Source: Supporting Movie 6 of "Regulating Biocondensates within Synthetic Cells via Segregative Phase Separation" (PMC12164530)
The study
The authors make cell-sized lipid vesicles (liposomes) on a microfluidic chip, with no living cells. They load them with two phase-separating systems: PEG plus dextran, which can separate into PEG-rich and dextran-rich phases, and poly-L-lysine (PLL) plus ATP, which can condense into droplets called coacervates. They study how the two systems and the membrane affect one another.

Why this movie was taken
To track coacervates in a liposome after both systems had been triggered by adding a hypertonic, high-pH buffer outside. The paper gives about 20 min after the trigger for the related data. Wide-field fluorescence. Green is FITC-labelled PLL, which marks the coacervates. Red is most likely the rhodamine-labelled lipid (DOPC membrane with 0.1% Rh-DOPE); the movie itself does not label its colours. Dextran does not appear to have its own colour here. Single panel, one liposome, 25 frames, printed clock 0 to 48 s, so about 2 s per frame. Scale bar 5 µm.

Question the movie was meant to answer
How do the coacervates in the liposome move, if at all, over this time?

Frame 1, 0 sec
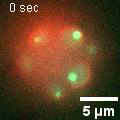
The system is a cell-like compartment without a cell: a DOPC membrane about 10 µm across enclosing PEG, dextran, PLL and ATP. The hypertonic buffer draws water out, crowding PEG and dextran until they can demix, and leaves the shrunken liposome with spare membrane. The rise in pH probably drives coacervation by giving ATP more negative charge while PLL stays largely cationic, so the two bind and condense. Coacervates could then diffuse through the lumen, be confined to one polymer phase or its interface, or stick to the membrane; tracking them should help tell these apart.

Condensation has already happened, because FITC-PLL is concentrated in separate droplets rather than spread through the lumen. Two bright coacervates, each roughly 1 µm wide, sit on one side, with a smaller one at the rim and a weaker spot opposite, where lipid signal is strong. Fainter, blurred patches may be coacervates at other depths. Most lie toward the periphery, which hints at membrane or interface association, though a wide-field projection cannot prove contact. The membrane is not a plain sphere: its outline bulges around the lower bright and the small rim coacervates, with a notch between them, as if spare membrane were already wrapping buds. PEG–dextran demixing cannot be confirmed, since neither phase is labelled. The droplets have not fused into one, but a single frame cannot say whether they are mobile.

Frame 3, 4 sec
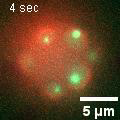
The coacervates are mobile, and they do not move alike. Over 4 s the weak coacervate in the lipid-rich region moves about 1.1 µm along the rim and inward, the small rim one moves about 0.6 µm toward the centre, the lower bright one shifts about 0.4 µm, and the upper bright one barely moves. A small, faint patch on the flank between the two bright ones slides about 0.8 µm along the rim. Pockets and lipid outline share a turn of roughly 5°, so some of this is the liposome rotating, but the unequal, differently directed steps show that rotation or drift alone is not enough. Free droplets this small would typically wander around 3 µm in water over that time, so crowded polymer, confinement or membrane contact probably slows them.

The lower bright coacervate shifts within a rounded, lipid-edged zone of dim FITC-PLL and looks blurrier, probably from a change in focal depth rather than growth. This zone, and fainter ones beside other coacervates, may be dextran-rich pockets in membrane bulges rather than separate out-of-focus droplets, as I first suggested. Bright lipid also shifts with the weak coacervate, which hints at membrane association. No coacervates fuse.

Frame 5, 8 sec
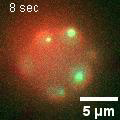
The coacervates now look mobile at two levels: they move inside small pockets, and at least one pocket moves as a unit. The upper bright coacervate, nearly still before, travels about 0.7 µm along the rim, and its dim FITC-PLL zone and lipid edge shift with it. The lower bright one moves a similar distance from the side of its zone toward the middle, while the zone shifts only about half as far. Most pockets and patches step in the same rotational sense, by a few degrees, so the liposome probably turns a little and carries them. The lower droplet's extra movement strengthens the pocket reading over chance overlap with out-of-focus droplets. Each pocket could be a dextran-rich domain, perhaps bulging out and wrapped in spare membrane; in other PEG–dextran vesicles, deflation frees membrane area and the dextran-rich phase can bud out [PMC6465328]. Dextran is unlabelled, so this remains a guess.

The small rim coacervate shifts about 0.65 µm outward and dims, and the small patch between the two bright coacervates fades to about half its strength, both probably by leaving focus rather than dissolving. The weak and upper coacervates are now about 3 µm apart, down from nearly 4, but remain separate.

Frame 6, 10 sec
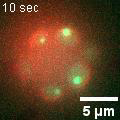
The coacervates keep moving while remaining tied to their own pockets. The lower bright one travels about 0.55 µm in 2 s, from near the middle of its zone to one edge, and looks more compact, probably because it has come back into focus. The zone itself, dim in FITC-PLL with a lipid-rich outer edge, moves much less in that direction, so the droplet appears to roam inside a roughly 3 µm compartment. The dim signal could be PLL partitioning weakly into a dextran-rich phase, though unlabelled dextran leaves that unproven.

The upper, weak and small rim coacervates instead shift about 0.7, 0.8 and 0.55 µm toward the same flank of the liposome, the upper and rim ones together with their dim zones, so pockets can move as units. The lipid outline shifts the same way by about 0.3 µm, so drift of the whole liposome probably supplies part of this shared step but not all of it. The roughly 3 µm gap between the weak and upper coacervates has stopped closing. No coacervates fuse.

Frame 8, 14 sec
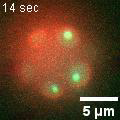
The coacervates keep jostling inside their own pockets, with no visible exchange between them. The upper bright coacervate swings about 0.55 µm back along the rim and then shifts inward, ending about 0.45 µm from its start. Its dim FITC-PLL zone follows, and the droplet stays on the membrane-facing side, so droplet and pocket are still moving largely together. The lower one retreats about 0.4 µm from the edge of its compartment. That back-and-forth fits Brownian motion in a small, possibly dextran-rich volume, with the phase interface or membrane as its boundary.

The small rim coacervate moves about 0.45 µm and regains a bright, compact core, supporting the idea that it had left focus rather than dissolved. Merging with the faint patch beside it could also add signal, but no fusion is resolved. The weak coacervate steps about 0.6 µm away from the upper one, then blurs into a faint patch edged by bright lipid, probably by moving in depth. Their gap is widening again, to over 4 µm, so their earlier approach was not a lasting attraction.

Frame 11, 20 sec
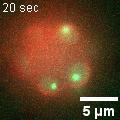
The coacervates are still moving, but each now spends its time near the boundary of its own pocket. The upper one moves about 0.7 µm outward, in steps of 0.2–0.35 µm, and its dim FITC-PLL zone moves outward with it, so the droplet remains at the membrane-facing edge with the zone trailing toward the lumen. The lower bright one makes only a brief excursion of about 0.25 µm and returns to the edge of its zone. Brownian motion in a small compartment could produce this, though repeated edge positions may also mean weak attraction to a polymer interface or the membrane. The lower droplet's earlier crossing of its pocket argues against firm anchoring there; the upper one has not yet shown such a crossing.

The small rim coacervate moves about 0.4 µm inward, and a dim, lipid-edged zone is now clear beside it. The faint patch I considered a possible fusion partner is therefore more likely its own pocket. The weak coacervate and its bright lipid fade together, probably by leaving focus. The three bright coacervates remain separate.

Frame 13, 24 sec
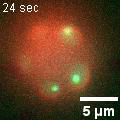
The coacervates stay caged in the same pockets and move little relative to them, which extends their time at the pocket edges. The small rim coacervate gives the clearest evidence of motion in depth. It moves about 0.6 µm outward and fades sharply, then comes back about 0.3 µm and regains a bright core, all within 4 s. Dissolving and re-condensing that fast at the same site is unlikely, so it probably left focus and returned.

The upper coacervate moves about 0.35 µm and then nearly stops, still at the outer edge of its dim FITC-PLL zone, which shifts with it inside a clearer lipid-rich border. The lower one creeps about 0.25 µm outward at its zone's edge. All three end up displaced partly the same way, so a few tenths of a micron may be drift of the whole liposome. This lingering slightly favours weak attraction to the interface or membrane, but Brownian motion could still explain it. A broad, faint patch on the far flank, opposite the two bright coacervates, becomes slightly clearer, and no coacervates fuse.

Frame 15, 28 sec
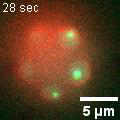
The two bright coacervates now behave differently, so whole-liposome drift cannot explain this motion. The lower one leaves its edge position, moving about 0.6 µm in steady steps toward the middle of its dim FITC-PLL zone. Its edge lingering was therefore short-lived, and Brownian motion inside a pocket explains it well enough. The upper one moves about 0.5 µm sideways and inward within 2 s and then stops, but its zone follows within the 4 s, so it ends still at the membrane-facing side. A persistent hold there, by the membrane or a polymer interface, remains possible.

The small rim coacervate instead travels about 0.8 µm outward and dims, reaching the outer edge of its zone, so its gap to the lower one widens from about 3 to nearly 4 µm. The broad patch on the far flank slides roughly 0.9 µm along the rim, consistent with a whole pocket moving, although its blur makes that distance uncertain. A pale patch returns in the lipid-rich region, possibly the weak coacervate's pocket back near focus. No coacervate visibly changes pocket or fuses.

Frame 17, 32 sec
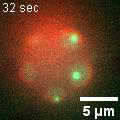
The coacervates still roam inside separate pockets, while the liposome itself probably drifts a few tenths of a micron: lipid borders, dim FITC-PLL zones and the far-flank patch shift broadly the same way. Against that background, the lower coacervate, which shifts only about 0.2 µm, ends nearer the lumen-facing side of its zone. The upper one moves about 0.7 µm along the rim and stays on the membrane-facing side of its zone, so it slides along that boundary rather than staying fixed at one point.

The small rim coacervate moves about 0.6 µm by a bent path and stays at its zone's outermost edge. Because the zone shifts by a similar amount, much of this may be drift, and the persistence of both droplets on the membrane side keeps weak attraction to the interface or membrane possible. The lipid-rich spot where the weak coacervate faded brightens again with a faint FITC-PLL signal, supporting loss and return of focus over dissolution. No coacervates fuse.

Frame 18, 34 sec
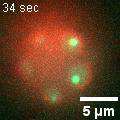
The coacervates, their pockets and the lipid outline all turn together, by about 5° in 2 s. The upper and lower droplets each move about 0.5 µm down their side. The small rim coacervate slides about 0.4 µm along the rim and blurs, the far-flank patch climbs about 0.8 µm, and the weak lipid-rich spot moves about 0.5 µm toward the upper droplet. Because membrane and contents share the turn, rotation of the whole liposome explains it better than separate droplet steps that happen to align. Thermal rotation of a vesicle this size in water would be about 4° in 2 s, so no external flow is needed, although a weak one cannot be excluded.

Local motion continues on top of this: the lower droplet reaches the edge of its dim FITC-PLL zone, and the upper one, still on the outer side of its zone, begins to move away from the lipid edge, from about 1.0 to 1.3 µm. Pockets and contents remain paired, without visible fusion.

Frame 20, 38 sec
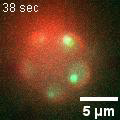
The coacervates continue their caged motion, and the shared turn seen at 34 s does not persist. For about 2 s most of the pockets and droplets keep turning in the same sense, more slowly, with the weak lipid-rich spot leading at about 0.8 µm. Then they part ways: the upper coacervate, the weak spot and the far-flank patch step back, the lower one moves inward, and the small rim one continues onward. The lipid outline hardly turns back, so this looks more like separate pocket and droplet motion than the whole liposome reversing.

The upper coacervate first slips about 0.25 µm, then jumps about 1 µm toward the weak spot, far more than its neighbours; its pocket shifts too, but by less. It looks slightly elongated, probably from moving during the exposure, though merging with an unseen small droplet cannot be excluded. The small rim coacervate loses its core and regains a weak one about 0.6 µm away, now at the side of its dim FITC-PLL zone instead of the outermost edge, which weakens the case for fixed attachment there. The lower one gains only about 0.3 µm and keeps to its zone's edge. No coacervate visibly changes pocket or fuses.

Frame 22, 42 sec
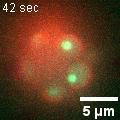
The coacervates remain caged, but the upper one has now left the membrane side of its pocket, where it had stayed through the first half minute. It moves inward by about 0.35 µm and then 0.3–0.5 µm, its distance to the lipid edge grows from about 1.25 to 1.7 µm, and it lies in the lumen-facing half of its zone. Firm attachment to the outer membrane therefore no longer fits; a polymer interface might hold a droplet weakly, though Brownian motion still suffices. An apparent inward move could also be the pocket rolling upward or downward over the curved liposome. The droplet becomes round again within 2 s, which supports motion as the cause of its elongated shape but would also fit a rapid merger.

The lower one shifts only about 0.2 µm per step. It sits about 1.6 µm from the membrane, on the side of its zone facing the small rim coacervate's pocket, with dim FITC-PLL extending the other way. The small rim coacervate moves about 0.35 µm inward with a sharper core, then blurs into its zone's middle, probably by changing depth. The weak lipid-rich spot moves about 0.6 µm away from the upper coacervate, while the far-flank patch stays nearly in place, so whole-liposome motion contributes little. No coacervate visibly changes pocket or fuses.

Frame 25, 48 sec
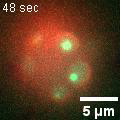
The coacervates end the movie still mobile and still caged. The upper one moves about 0.45 µm outward in 2 s and returns, so it gains almost no ground; its bright core broadens, probably by a change in depth, although a small unresolved merger is possible. The lower one moves less and settles, sharply focused, at the side of its dim FITC-PLL zone that faces the small rim coacervate's pocket, where it has stayed for roughly 14 s. Weak attraction to a polymer interface could hold it, but with steps this small, diffusion alone could take about as long to cross the pocket.

The small rim coacervate's zone shifts about 0.7 µm along the rim toward the lower one, with only a weak core at its outer side, yet the pockets do not visibly merge. The weak coacervate sharpens at 44–46 s and blurs again by 48 s, fitting motion in depth.

Over 48 s, then, droplets roam within pockets while the pockets shift and rock, with no resolved fusion or exchange. In liposomes without this polymer demixing, small PLL–ATP coacervates diffuse freely and fuse, about eight becoming about two within minutes [PMC6470218]. Confinement here, probably in dextran-rich membrane bulges like the petals seen in this study's dextran-labelled movies, would keep them from coarsening into one.

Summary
The hypertonic, high-pH buffer shrinks the liposome, crowding PEG and dextran, and promotes PLL–ATP condensation, probably by making ATP more negatively charged. Condensation was already complete enough at 0 s for FITC-PLL to sit in separate coacervates near the periphery, and the membrane bulged outward around several of them. From 4 to 20 s these droplets jostled, mostly by less than 1 µm between notes, inside dim, lipid-edged pockets that also shifted. The lower bright coacervate left its pocket edge between 24 and 28 s. The upper one stayed on the membrane-facing side of its pocket until about 32 s, moving mainly with the pocket, and then shifted inward by 42 s. At 34 s droplets, pockets and membrane turned together by about 5°, so the liposome rotates; the movements by 38 s were less coordinated. At 48 s each bright coacervate was still separate. The small rim and weak coacervates faded and returned, probably by leaving focus. The pockets are probably dextran-rich membrane bulges, which would limit coacervate encounters and fusion.

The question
The coacervates move, but locally: they show small, back-and-forth, Brownian-like steps, and none crosses the lumen. Typical steps of the two bright ones are 0.3–0.45 µm in 2 s, against nearly 2 µm expected for a free 1 µm droplet in water. The lower one is clearly caged: its typical displacement stops growing at about 0.45 µm after roughly 8 s, and it ends within about 0.2 µm of its start. The upper one ends about 2 µm from its start, partly because its pocket moves or rolls. No fusion or pocket exchange is resolved. The movie answers clearly that they move, and partly how. The differing steps at 24–28 s show motion beyond whole-liposome drift, while the shared turn at 34 s shows that liposome rotation contributes. Motion in depth is only inferred, and unlabelled dextran leaves the cage unidentified here.

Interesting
1. Each bright coacervate sits in its own dim FITC-PLL zone, and the lipid outline bulges around these zones, most clearly around the lower one, with a notch between it and the small rim coacervate's pocket. In this study's dextran-labelled movies, dextran-rich petals bulge from the membrane in the same way and some are reported to hold coacervates. PLL may partition weakly into such a pocket, within which smaller droplets could already have merged. I am fairly sure of the pairing, less sure of the cause, since blur could contribute. Labelled dextran and confocal stacks of this same motion would test it.

2. Droplets linger at pocket boundaries: the upper one on the membrane side for about 30 s before leaving, the lower one for roughly the last 14 s on the side facing the neighbouring pocket, away from the membrane. They might adsorb weakly to the PEG–dextran interface. My confidence is low, because slow diffusion could do the same. Longer, faster 3D tracking relative to the pocket boundary, with interfacial tension varied, could distinguish them.

3. Lipid signal stays stronger on one side and often brightens around the weak coacervate. Spare membrane may fold or bud there, or lipid may coat the droplet. I am fairly sure of the asymmetry, but out-of-focus membrane could explain the overlap. Confocal imaging, FRAP of the lipid, and coacervate-free controls would help.

